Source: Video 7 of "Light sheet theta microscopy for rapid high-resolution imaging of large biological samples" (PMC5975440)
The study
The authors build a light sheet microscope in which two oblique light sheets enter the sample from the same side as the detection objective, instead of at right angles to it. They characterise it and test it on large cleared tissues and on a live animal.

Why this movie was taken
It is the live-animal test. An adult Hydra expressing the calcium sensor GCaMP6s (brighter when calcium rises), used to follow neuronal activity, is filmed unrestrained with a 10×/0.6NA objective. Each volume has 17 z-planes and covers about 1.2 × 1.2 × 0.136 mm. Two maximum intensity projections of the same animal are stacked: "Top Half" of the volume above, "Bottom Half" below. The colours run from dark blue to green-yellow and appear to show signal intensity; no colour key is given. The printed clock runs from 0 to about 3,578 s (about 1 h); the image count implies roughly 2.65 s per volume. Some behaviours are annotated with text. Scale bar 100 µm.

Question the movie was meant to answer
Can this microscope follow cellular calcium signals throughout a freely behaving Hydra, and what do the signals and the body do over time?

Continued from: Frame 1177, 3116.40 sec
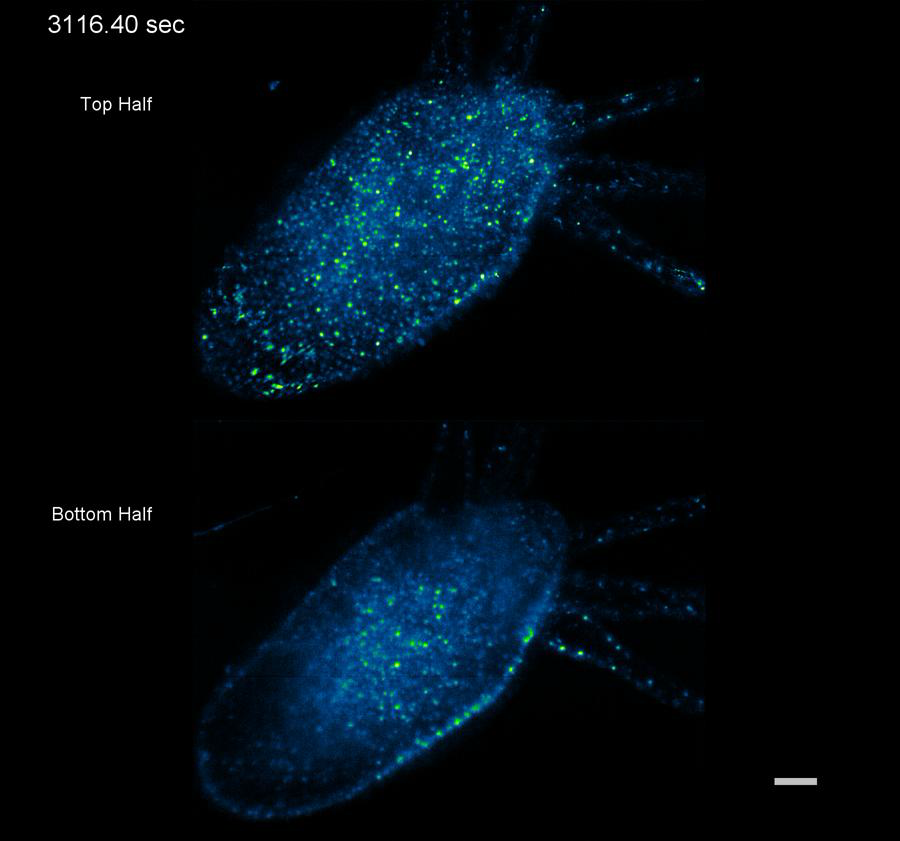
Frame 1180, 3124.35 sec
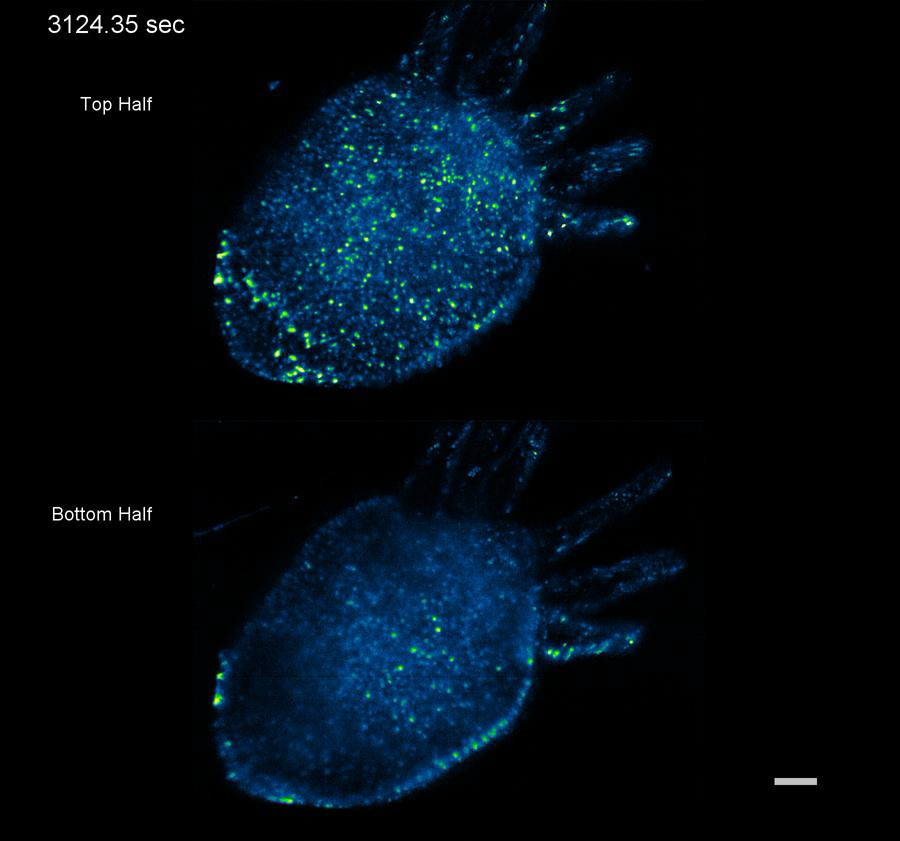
The contraction that seemed to be starting at 3116 s is now well under way: in 8 s, about three volumes, the column shortens from roughly 1.0 to 0.85 mm and broadens, while the tentacles shorten and thicken. Two tentacles reach about 75 µm farther in the lower half-volume than in the upper, although the column outlines nearly match. If the lower half is scanned first, as the dim lower rim at 3116 s suggested, the tentacles are still retracting within one scan, though tips lying at different depths could look similar.

Foot cells that were streaked and moderately bright are now sharp, and they form brighter clusters in an arc around the dimmer aboral end. Bright patches also appear on the lower rim. Calcium has therefore probably continued to build in contraction-burst neurons as ectodermal muscle pulls, with crowding adding to the clusters. In the lower mid-column fewer cells are bright, so the rise is not body-wide.

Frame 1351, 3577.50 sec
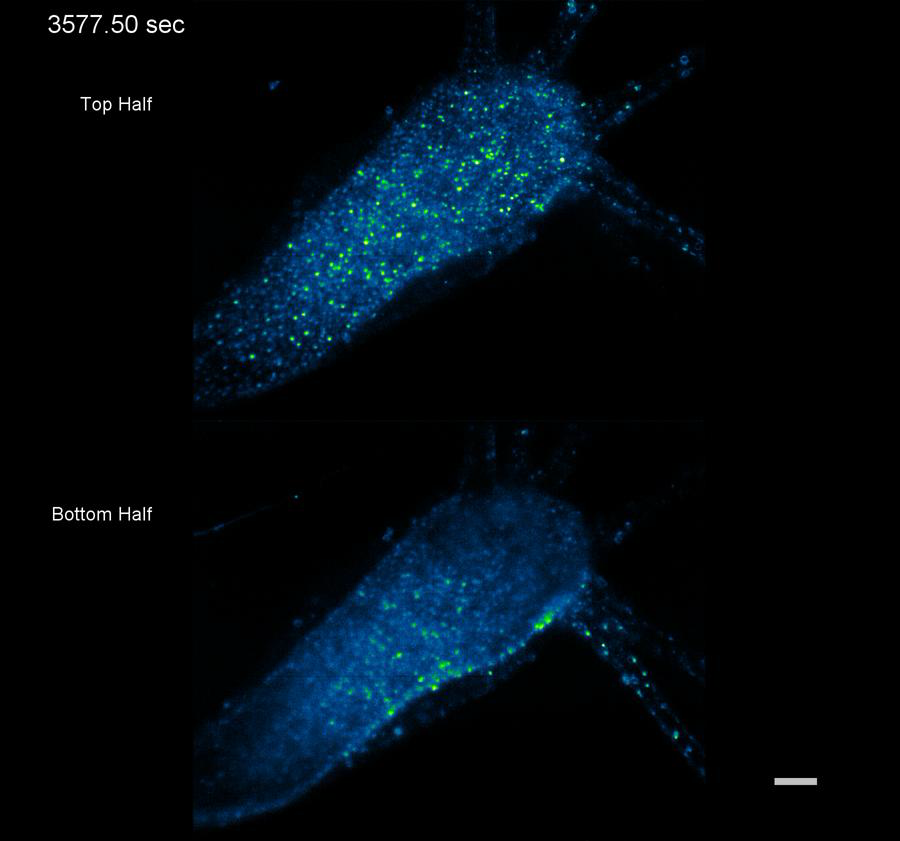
The Hydra completes the contraction and relaxes into another long extension, which lasts to the end of the recording. At 3204 s the column is almost round, about 0.7 mm across, and its aboral wall is flattened, yet only scattered foot cells remain bright. Calcium has again fallen before the body recovers. The column then lengthens steadily to at least 1.1 mm, until its foot leaves the field, and no contraction follows.

Between 3307 and 3315 s the column narrows by about 25–30 µm and the whole lower half brightens by roughly 7–24%, most near the head, then keeps that level, as at 1121 s. A circular squeeze that packs the wall explains this better than a calcium burst. The lower body later narrows most and one flank becomes concave, probably from uneven muscle tone.

The foot cells in view stay dim for more than five minutes, but near the very end, at about 3562–3570 s, a small group close to the foot flashes and is dark again by 3578 s, without shortening. A few neurons can therefore be active there without a full contraction burst.

Over the hour, repeated foot-cell bursts with contraction are the clearest calcium signal. Most mid-column brightness is steady apart from slow fading, partly bleaching, since a stationary particle lost over half its brightness. Seconds-long volumes leave the order of calcium and movement at onset unresolved.

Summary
Hydra moves by setting ectodermal lengthwise muscle, which shortens the body, against endodermal circular muscle and a fluid-filled cavity. Known nerve nets coordinate these muscles. Here the animal alternated between slow extension, over minutes, and contraction to a near-sphere with stubby tentacles, within seconds to tens of seconds. Contractions were seen near 175, 326, 477, 644, 811, 1033, 1375, 1463, 2107, 2178, 2305, 2504, 2679, 2910 and 3124 s. In all of them cells near the foot brightened together, as expected of contraction-burst neurons driving ectodermal muscle. They were usually mostly dim again before the column relaxed. The longest extensions, about 1534–2091 s and from after 3204 s to the end, passed with foot cells dim wherever visible, except for a brief local flash near 3570 s. Most mid-column cells stayed bright in both states, probably reflecting expression or resting calcium, and the signal faded partly through bleaching. A few flashed repeatedly during the first extension, as RP1 neurons do during elongation in other work (PMC8528277). The column narrowed by 20–30 µm within 8 s at 1026 (labelled radial contractions), 1121 and 3315 s, and each time the whole lower half brightened together. At the last two the gain lasted for minutes, so squeezing of the wall explains it better than an endodermal burst.

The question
The movie answers it partly. It clearly shows that cell-sized signals can be followed for an hour in a freely deforming Hydra, and that foot-cell signals rise with contraction: dim at 167, 1534 and 2488.35 s, bright at 175, 810.90 and 2496 s. Brightening while the column was still long (469, 3116 s) argues against crowding as the whole cause. "Throughout" is not shown: the 136 µm depth probably misses much of the body, and foot and tentacles leave the field. Volumes of about 2.65 s cannot resolve spikes or firing order, and fast movement streaks cells. Without a calcium-insensitive reference, slow mid-column changes remain ambiguous, and cell identity is unproven.

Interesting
1. Foot-cell signals often fade while the body is still round (223, 851, 1089, 3204 s). Muscle tension, muscle calcium or slow elastic recovery may outlast neural firing. The observation is fairly secure, the mechanism a guess. Image neuronal and muscle calcium together in two colours, at higher speed.

2. Contractions are irregularly spaced, about 75 to 640 s apart, and several followed closely after long extensions (1375 and 1463 s; 2107, 2178 and 2305 s). The pacemaker may depend on posture, cavity pressure or other nets; in other work low osmolarity raises and high osmolarity lowers contraction-burst activity (PMC7452734). Confidence is low, with few examples. Record for many hours, then change cavity volume or osmolarity and measure intervals.

3. Synchronous brightening is strongest near the foot, where an arc of clusters reappears (2504, 2679 s), and streaking at 3116 s hints that pulling may start there. In other work the foot's motor circuit fires first at the onset of a burst (PMC8144215). The foot could initiate contraction, or merely hold more net neurons. Confidence is moderate for the pattern, low for initiation. Test with faster whole-body imaging, a net-specific marker and local foot ablation.

